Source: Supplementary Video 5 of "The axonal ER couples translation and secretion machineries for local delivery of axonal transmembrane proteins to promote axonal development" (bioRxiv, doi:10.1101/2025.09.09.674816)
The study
The authors use cultured rat hippocampal neurons to ask how transmembrane proteins made in the axon leave the endoplasmic reticulum (ER) and reach the plasma membrane.

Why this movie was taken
It looks at the SNARE protein SEC22B in living axons alongside two subunits of the NRZ tethering complex or a newly made cargo. There are three columns, each with GFP-SEC22B (yellow, top), a HaloTag-labelled partner (magenta, middle) and the merge (bottom). Partners are, left to right, Halo-ZW10, Halo-NBAS and RUSH-SYT1-Halo, a synaptotagmin-1 cargo held in the ER until biotin is added. The cargo cells were treated for 30 min with brefeldin A, which blocks ER-to-Golgi traffic. Spinning disk confocal; the matching figure panels were taken every 1 s for 3 min, presumably the same here. No clock is printed, and the file contains many repeated frames. Scale bar 5 µm.

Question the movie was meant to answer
How are SEC22B and each partner distributed along the axon relative to each other, and how does each behave over time?

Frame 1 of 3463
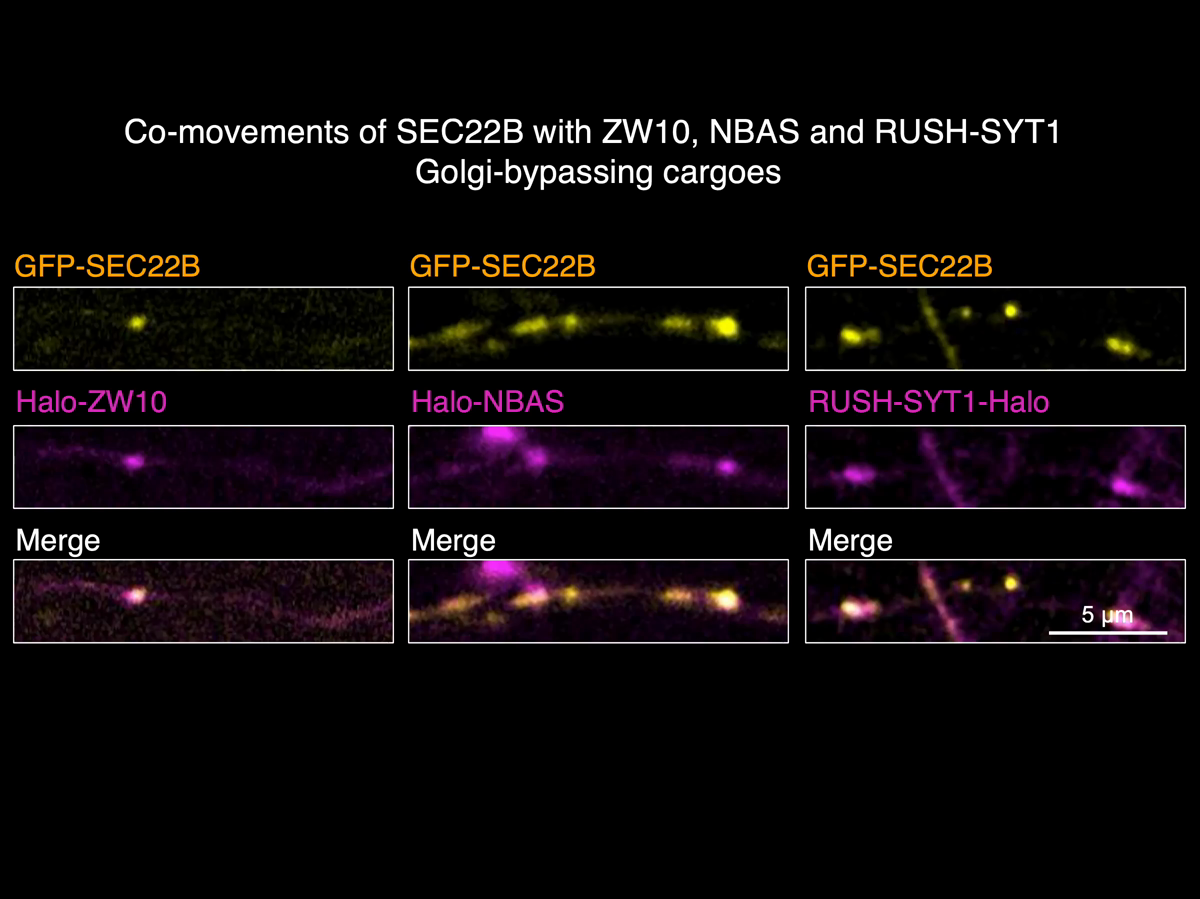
An axon carries a thin, continuous ER along its shaft, usually far from the Golgi in the cell body, so membrane proteins made locally need another way out. SEC22B is an R-SNARE known for fusion between ER and Golgi membranes. ZW10 and NBAS belong to NRZ, which in other cells sits on the ER and captures incoming COPI vesicles. The experiment asks whether these proteins share carriers in axons, and whether SEC22B accompanies SYT1 when brefeldin A blocks the Golgi route.

SEC22B is already concentrated in discrete spots and short, elongated structures, with much weaker signal between them. In the ZW10 axon, its single clear punctum coincides with the ZW10 peak, while fainter ZW10 extends along the shaft. NBAS matches the brightest SEC22B spot and overlaps part of an elongated one, but a small spot beside that has little NBAS, and a large NBAS patch at the axon's edge has little SEC22B. SYT1 overlaps two elongated SEC22B structures and a crossing neurite, yet two small round SEC22B spots carry little detectable cargo.

SEC22B therefore probably occupies more than one compartment. Overlap at this resolution could mean shared membrane or close apposition; coordinated movement would favour shared or physically linked membranes.

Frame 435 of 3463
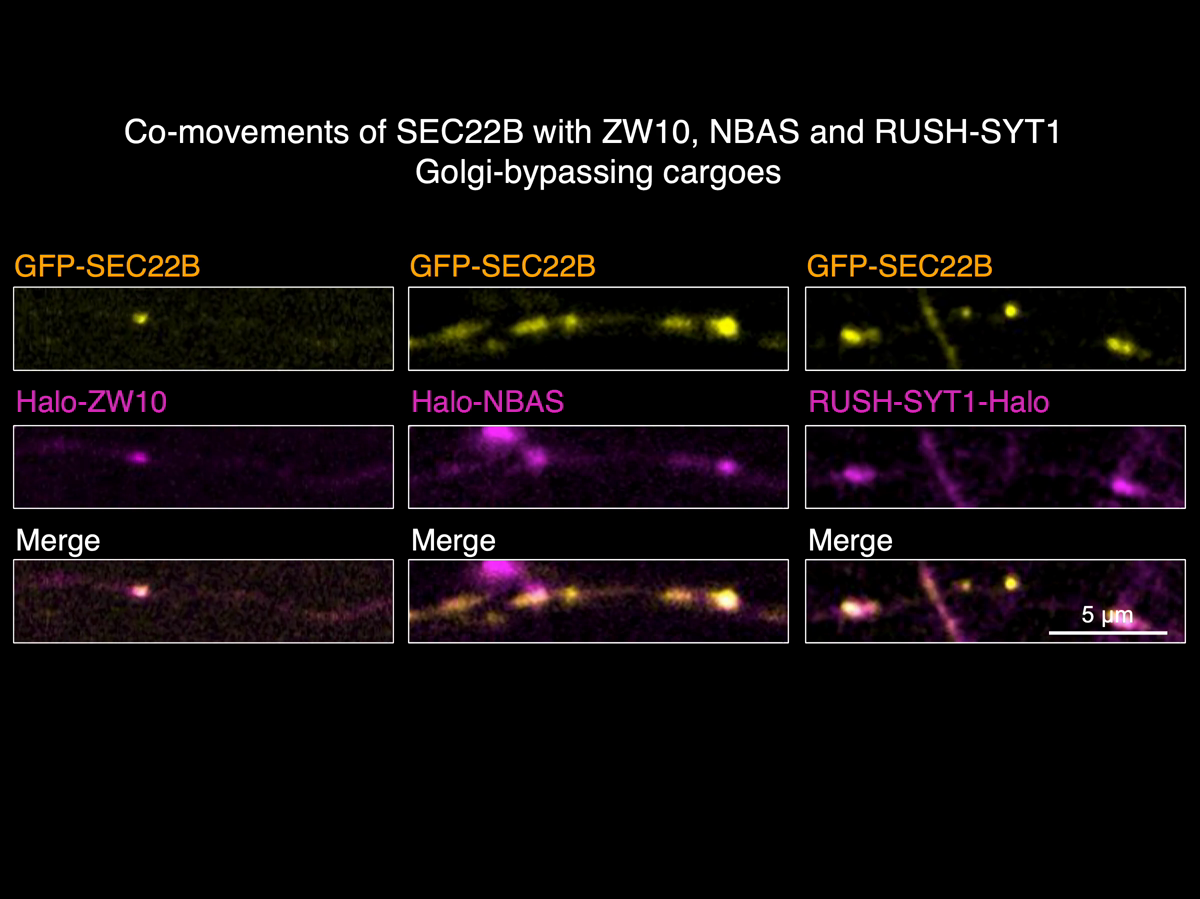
The SEC22B–ZW10 structure stays essentially in place and the two proteins remain together, with no sustained run along the axon. Its small displacements, at most about 0.2 µm, are shared by both signals but are close to the frame-to-frame jitter. Persistent overlap makes a chance crossing of two independent carriers less likely. A plausible reading is a local ER-associated site or a paused carrier where the SNARE and its tether are held close together, but the two could still be on separate, apposed membranes.

ZW10 becomes dimmer in both punctum and shaft, most clearly early on; bleaching or a focus change could cause this, so it is not evidence that ZW10 leaves the membrane.

The NBAS and SYT1 axons show virtually identical images throughout, probably repeated frames, so their stillness cannot be taken as stable membrane or stalled cargo. Coordinated transport has yet to be shown for any of the pairs.

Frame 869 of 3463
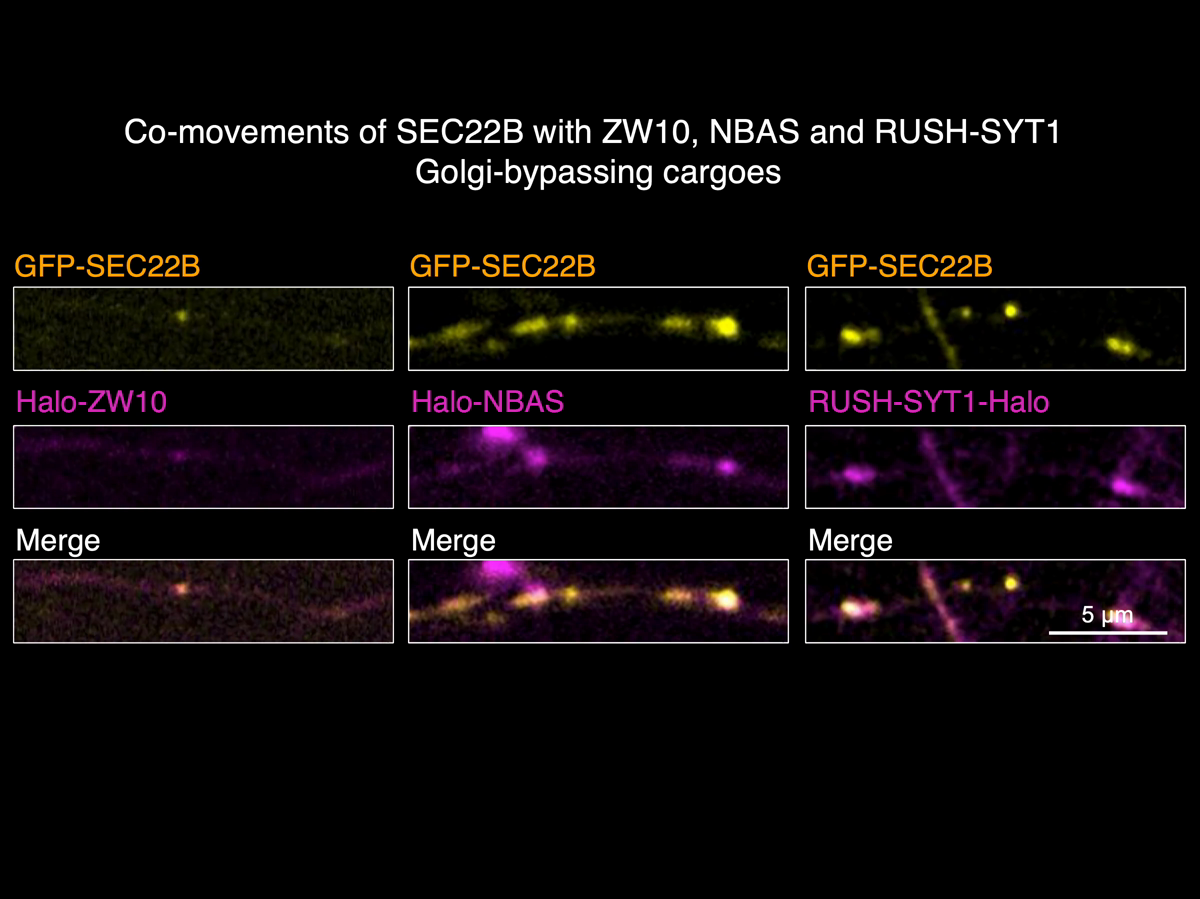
The SEC22B–ZW10 structure turns out to be a mobile carrier that had paused. It first only drifts by about 0.3 µm, then shifts to about 0.8 µm on the opposite side of its starting point, reverses, and stops about 1.7 µm beyond that point. During the return, both proteins jump nearly 1 µm ahead for about two images and fall back before continuing. No punctum remains at the old site, so a fixed ER-associated site is now less likely than the paused carrier suggested earlier. Pausing and reversing fit motor-driven transport on microtubules, though no motor is labelled and the axon's polarity is unknown.

As the carrier turns round, ZW10 is already about 0.4 µm along the new direction while SEC22B has yet to follow, then the two coincide again. Sequential imaging of a moving carrier would produce this gap, as could two linked membranes briefly separating. Their shared displacement supports physical association.

Late in the return both signals dim, ZW10 more so, while shaft ZW10 persists. Partial ZW10 release is possible, but focus or bleaching could contribute. The NBAS and SYT1 images remain unchanged, so they add no evidence about movement.

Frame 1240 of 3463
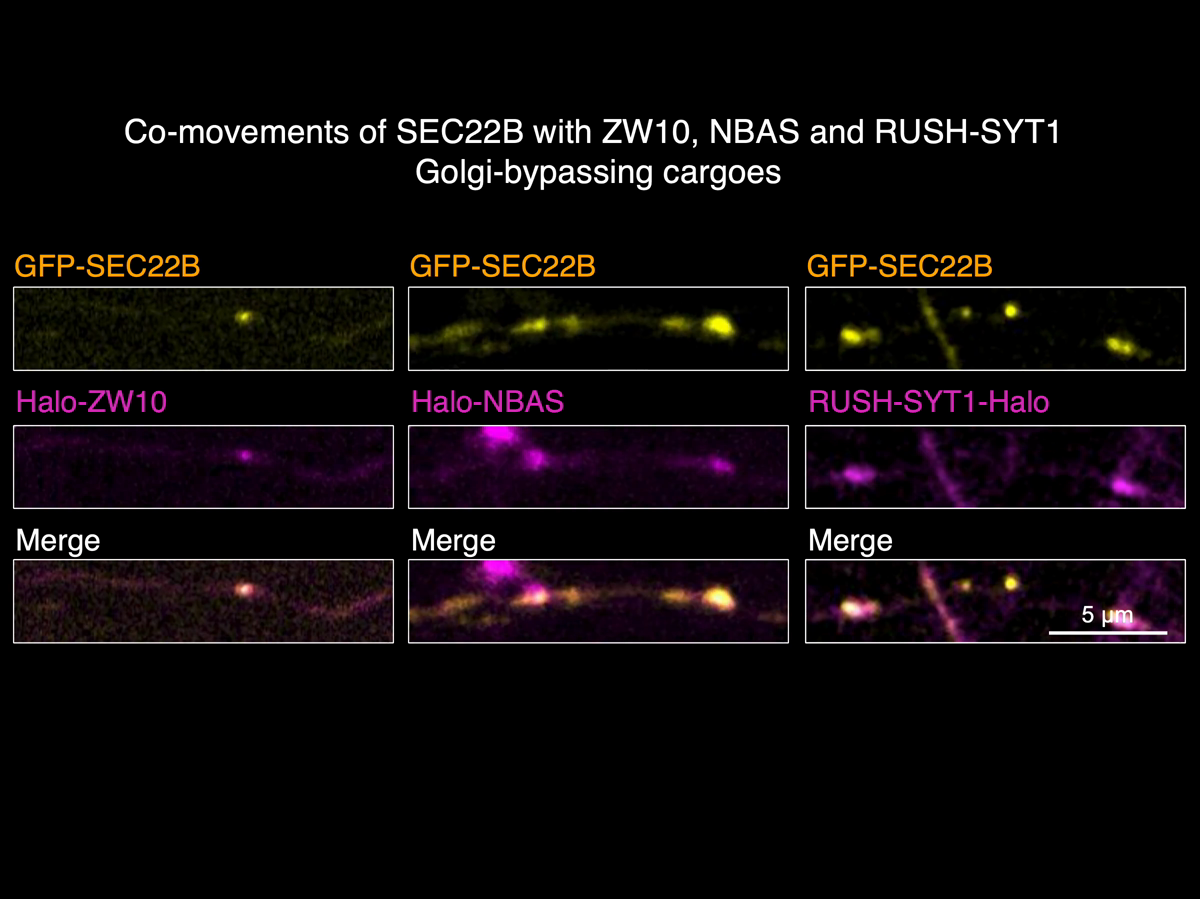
The SEC22B–ZW10 carrier makes another run, with both proteins aboard. After a brief pause it travels nearly 3 µm along the axon, most of it within about four images, or roughly 0.6 µm/s if images are 1 s apart. That speed suits microtubule motors. It then backs up roughly 0.7 µm and regains most of that distance. SEC22B and ZW10 overlap at each stop, and no punctum is left behind. Sharing repeated runs and reversals makes two unrelated neighbours unlikely, so ZW10 probably rides on the SEC22B membrane or on one linked to it. Short back-steps would suit opposing motors, though none is labelled.

SEC22B in the punctum regains most of its brightness, but ZW10 stays at about 60% of its level before the run until brightening in the last image. Shaft ZW10 is steady. Focus probably explains part of the earlier dimming, while partial ZW10 release remains possible. The final stillness is a held image.

The NBAS axon now changes for the first time: its brightest SEC22B spot and matching NBAS spot both shift about 0.3 µm the same way, while the NBAS-rich edge patch stays put. This hints at coupling, but the small neighbouring SEC22B spot also fades, so focus could contribute. The SYT1 axon is unchanged and remains uninformative.

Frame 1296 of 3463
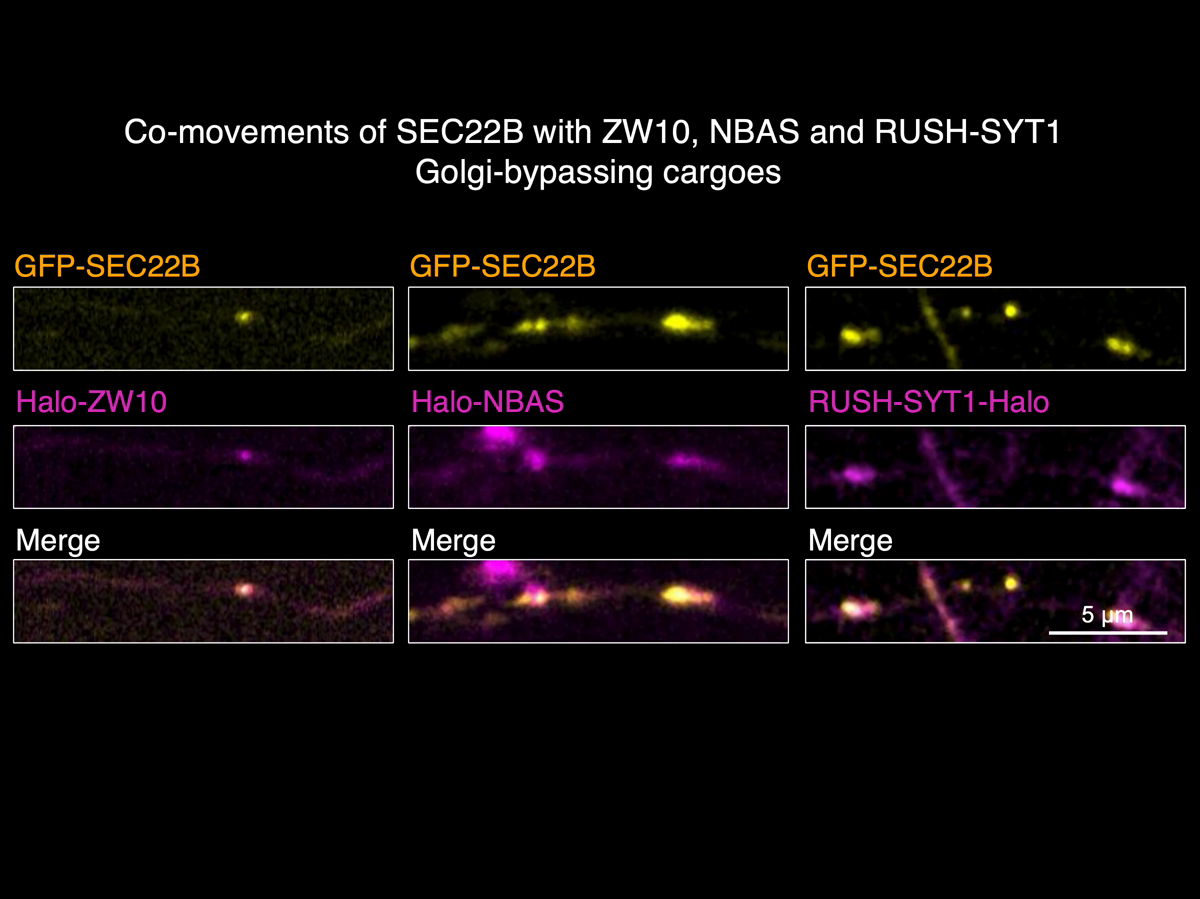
The SEC22B–NBAS structure now moves along the axon, giving the first clear co-movement for this pair. The brightest SEC22B spot holds nearly still, creeps about 0.5 µm, then jumps roughly another 1.3 µm to reach the dimmer SEC22B spot beside it. Its NBAS signal goes the same way, slightly ahead of SEC22B during the creep. The other NBAS spot and the NBAS-rich edge patch stay put, ruling out drift of the whole axon. This supports the coupling suggested earlier over a focus change, and probably reflects a motor pulling a membrane that carries both proteins, or two linked membranes.

On arrival, both signals stretch into a tail pointing back toward the starting site. The membrane may be drawn into a tubule, though motion during exposure could also smear it. SEC22B now overlaps the dimmer spot's position, but this cannot distinguish fusion from passing alongside.

The ZW10 and SYT1 axons show no visible change, probably held images.

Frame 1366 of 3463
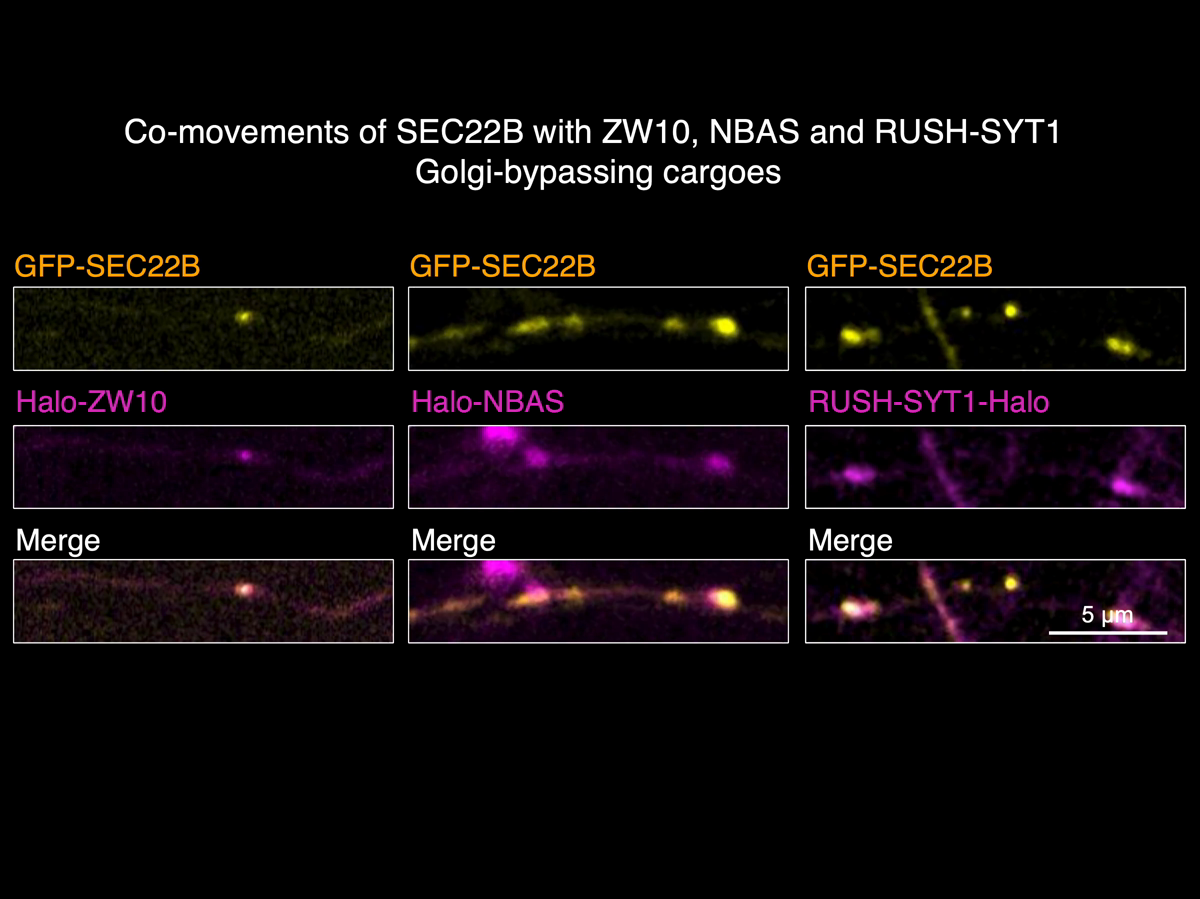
The SEC22B–NBAS carrier reverses and pulls away from the dimmer SEC22B spot it had reached. It goes back about 1.2 µm, slips toward the dimmer spot again, then ends about 2 µm from where this interval began, near its original site. The dimmer spot reappears in place with little NBAS, so the contact did not become a lasting merger; brief fusion or membrane exchange remains possible.

Between the two moves, the SEC22B membrane is drawn out over roughly 2.5 µm, with a faint leading end that also carries NBAS. It keeps this shape while its main mass barely advances, then gathers into one compact spot at the leading end. Motion smear alone is therefore less likely than a tubule under tension, perhaps pulled by opposing motors, though two small carriers moving in tandem could look similar. NBAS finishes about 0.4 µm behind SEC22B, which sequential exposure could explain.

The other NBAS structures stay put, and the ZW10 and SYT1 axons are unchanged.

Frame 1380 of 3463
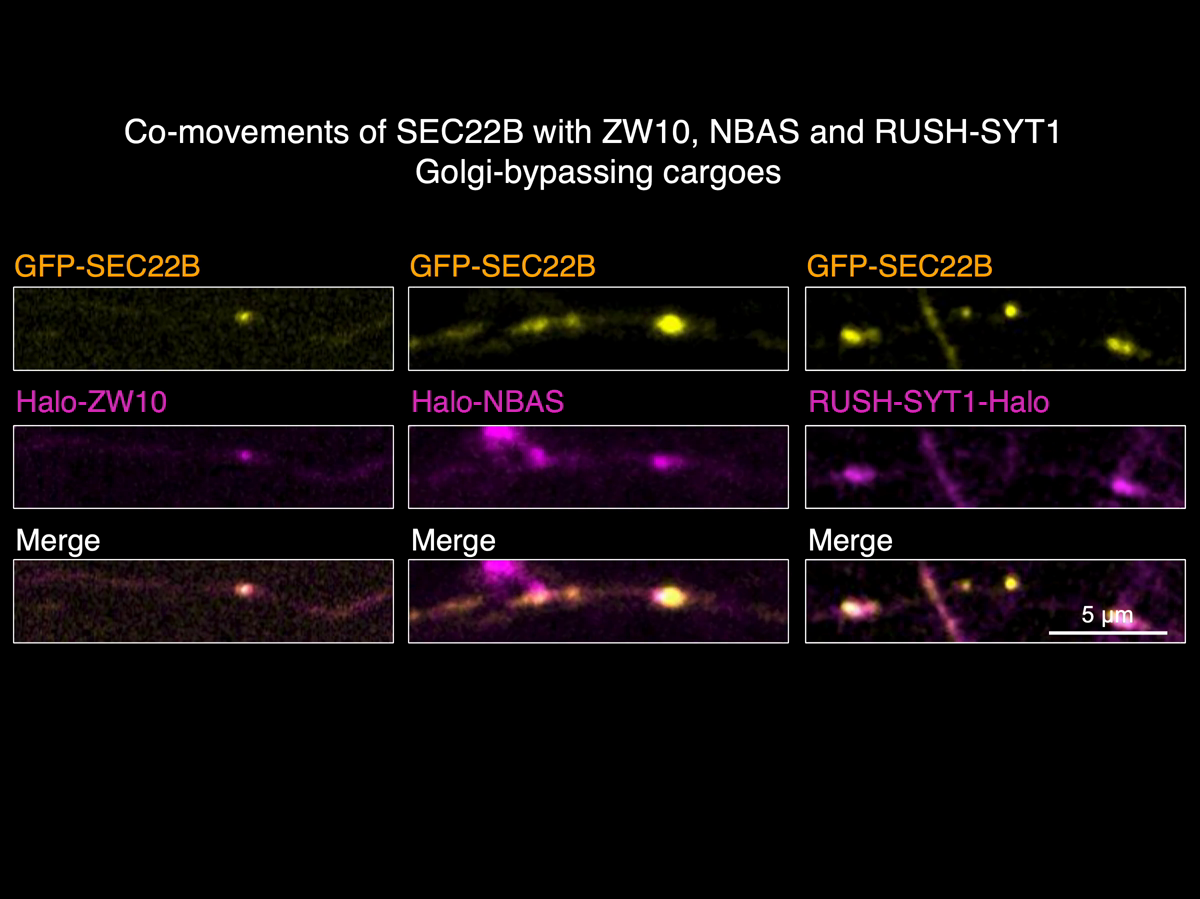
The SEC22B–NBAS carrier reverses once more and runs to the dimmer SEC22B spot, its second visit there. It starts with about 0.6 µm of SEC22B movement, while NBAS stretches out and moves roughly 1.1 µm. SEC22B then covers another 1.6 µm and nearly catches up, so both travel about 2.3 µm in total. This takes only about two images, or roughly 1 µm/s at the presumed 1 s interval, which fits fast motor-driven transport. The stationary NBAS structures again rule out drift.

NBAS leads SEC22B in this run. It had led slightly the other way during the preceding outward run, and was displaced toward the dimmer spot only once the carrier began to turn. An offset that changes side with direction is what a slightly later NBAS exposure would give, so the timing explanation is strengthened and there is no need for NBAS to occupy one end of the membrane.

The carrier and dimmer spot now form one compact, bright SEC22B signal, with NBAS already about 0.4 µm past the spot's own position. Repeated return suggests a preferred stopping or contact site, but fusion and simple overlap remain indistinguishable until they separate or move together. The ZW10 and SYT1 axons are unchanged.

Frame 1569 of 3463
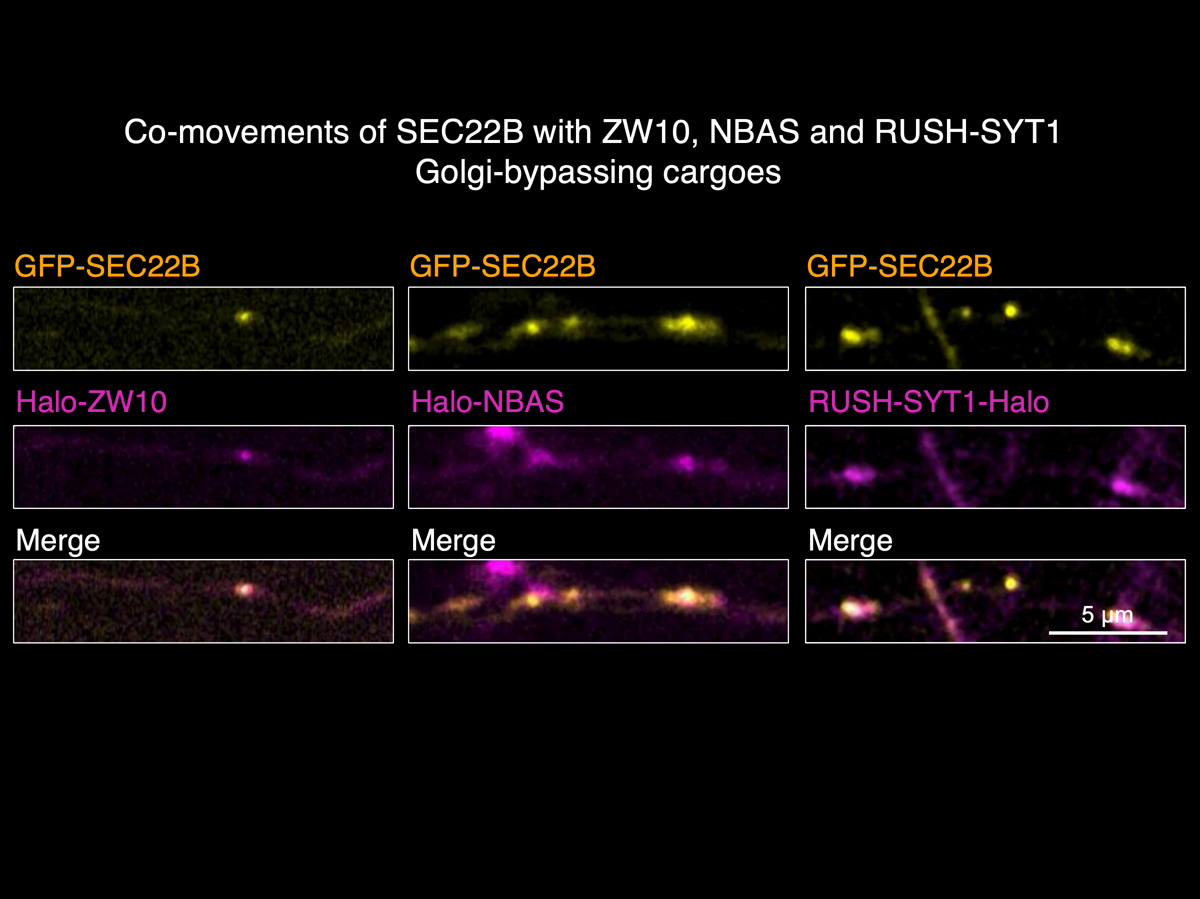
The SEC22B–NBAS carrier parks just beyond the dimmer, resident SEC22B spot and extends membrane back toward where it came from. Its NBAS sits about 0.7 µm past the resident spot's position, so the elongated bright SEC22B body is probably the carrier lying beside an NBAS-poor neighbour. Offsets between the two signals during this stall therefore need no exposure delay: the SEC22B peak includes the resident spot, while NBAS marks the carrier.

A limb containing both proteins moves out past the resident spot to nearly 3 µm from the carrier, shortens by about 1 µm and merges back. At first its SEC22B is continuous with the body, at about twice the usual shaft level. A limb that persists while its base is still cannot be motion smear, so a tubule, probably pulled by motors, fits well. A small swelling then appears near the far point again and stays there, now without a SEC22B bridge above shaft level. That could be a detached small carrier or a tubule too thin to see.

At the end the carrier slides about 1.1 µm back across the resident spot toward the swelling. The other NBAS structures stay put, and the ZW10 and SYT1 axons are unchanged.

